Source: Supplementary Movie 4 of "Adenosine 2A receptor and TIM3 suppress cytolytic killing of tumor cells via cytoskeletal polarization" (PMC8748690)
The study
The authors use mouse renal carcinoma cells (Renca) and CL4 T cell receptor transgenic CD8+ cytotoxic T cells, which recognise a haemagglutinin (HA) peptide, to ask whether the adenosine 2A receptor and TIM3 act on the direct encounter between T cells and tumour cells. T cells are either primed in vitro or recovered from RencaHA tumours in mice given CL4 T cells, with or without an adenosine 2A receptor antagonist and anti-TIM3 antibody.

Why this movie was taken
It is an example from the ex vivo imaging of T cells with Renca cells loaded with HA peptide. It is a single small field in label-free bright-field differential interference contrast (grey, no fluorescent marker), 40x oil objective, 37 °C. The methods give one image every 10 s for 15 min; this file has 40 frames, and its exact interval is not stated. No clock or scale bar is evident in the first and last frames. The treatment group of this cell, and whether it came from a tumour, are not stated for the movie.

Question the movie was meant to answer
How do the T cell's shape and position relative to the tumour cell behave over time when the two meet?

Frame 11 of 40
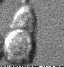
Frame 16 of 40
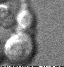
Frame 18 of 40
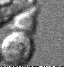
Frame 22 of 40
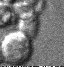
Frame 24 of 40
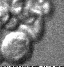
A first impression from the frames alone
The broad contact is repeatedly lost and rebuilt without full separation. Seen: the T cell makes a broad cap (11), narrows to a stalk (15-16), re-engages (21-22), forms a dome (27) and a compact pairing (31), rounds up and loosens (33-34), then re-seats (37-38). No frame shows it clear of the target. Established: productive CTL couples elsewhere usually round up and lose the uropod progressively. Inference: adhesion may persist while the actin support of the interface fails intermittently, so the state would be oscillating or bistable and not a single failed synapse. That differs from a simple stable-versus-sliding classification.

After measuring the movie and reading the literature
Sliding T cell shows no repeated contact loss
In this one pair of cells the T cell stays attached while it shifts around the tumour cell, and its apparent contact width varies unevenly, without the repeated loss and rebuilding that was reported.

The tests that would decide this claim, contact area in three dimensions and actin with calcium over many couples, cannot be run on one small bright-field movie. What can be tested, apparent width over time, came out against it.

The claim was that a T cell repeatedly loses and rebuilds a broad contact with a tumour cell without letting go. One part holds: in 0 of 36 frames after coupling is it clear of the target. The series of losses does not. I fitted the tumour cell, unwrapped its surroundings and measured width between the T cell's bright and dark edges, then repeated this 200 times with shifted circles and windows. The 'stalk' at 15-17 is as wide as the earlier 'cap' (21.1 against 20.6 px): the eye follows the bright strip and misses the grey sheet beside it. At 21-23, where contact was said to be re-formed, it is narrower (16.6 px). Frame 34 looked like a real dip (11.7 px, and lowest in a second measure), but it stands below its neighbours in only 63% of the repeats, and a bright bridge persists. No period exceeds chance (p=0.22).

Some evidence stays on the other side. The dip in 19-23 is stable in the arc measure, though the line measure does not show it for 21-23. Width varies more than in Movie 2 (CV 0.14 against 0.08), but p is 0.053 and guiding differed. The method recovers synthetic contacts of 12-20 px but overestimates narrower ones, so the depth of a brief narrow neck could be missed.

What is clear is a shift in position: dwell near -79 degrees, about 4 degrees per frame in 20-30, dwell near -34 degrees. Against the paper's criterion of one interface diameter it is borderline: 1.08 from frame 5, but 0.84 from frames 5-9 and 0.71 from frames 8-19. Rotation of the target and pushing by neighbours are not excluded.

The source paper shows this movie as its second translocation example, and describes transient lamellae that destabilise couples; Supplementary Fig. 2 and the supplementary text add no couple measurements. The nearest other paper, PMC12207883, reports polarity lost before contact breaks; PMC5775504 reports stable and motile phases on artificial surfaces.

My reading, at about 75%, is an attached T cell translocating with a changing outline. Lamellar turnover as the cause is inferred. Intermittent actin failure and bistability are untested here, and nothing in this couple requires them.

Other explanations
1. Repeated collapse and regrowth of contact (oscillating or bistable). For: a shallow dip in 19-23 in the arc measure; a possible one-frame dip at 34, lowest in both measures in their first run. Against: two of the named changes are absent or reversed, 34 is fragile, the two measures disagree on 21-23, no period, one couple. About 5%. 2. Projection, DIC shading or tilt makes a nearly constant contact look narrow, as the whole account. For: at 15-16 the eye follows the bright strip while a grey sheet with a dark right edge continues beside it; the interface turns relative to the shear axis. Against: focus proxies do not track width, but they do not test tilt. About 15%. 3. Cells that crowd in from about frame 20 push the couple. For: they arrive as the shift happens. Against: nothing measured; timing in one couple only. About 5%; it could also act together with translocation.

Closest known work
PMC8748690 (source, opened at passages and figures): this same movie as translocation, plus transient off-interface lamellae; no width trace seen. PMC12207883 (opened at passages): nearest other paper; human T cells scored for translocation, off-interface lamellae, interface diameter relative to cell width, and detachment, where polarity is lost substantially before membrane contact breaks; differs in species and in how suppression is made; no cycling in the passages read. PMC5775504 (opened at passages): periods of stable and motile contact on artificial surfaces, and durable contact without a stable synapse; differs in being planar. PMC7049817 (opened at passages): WASP and actin foci sustain synapse symmetry; imaged actin. PMC2707003 (abstract only). Ref 7 of the source was not found in two searches and not read. Left as new: nothing established; only irregular width variation in one couple.

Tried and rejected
Periodicity test: none beyond chance. Frame 34 as a firm narrowing: withdrawn after the perturbation test. Greater instability than Movie 2: withdrawn as not established. Clear translocation by more than one diameter: kept only as the authors' label, since my value depends on the baseline. Pseudo-integrated DIC: streaks, not used. Bright-only width: ignores the shaded side. Circle fit is offset by DIC shear, so widths are apparent; edge windows were guided by eye; necks below 12 px are overestimated. Not possible here: three-dimensional contact area, actin, calcium, treatment comparison, many couples.

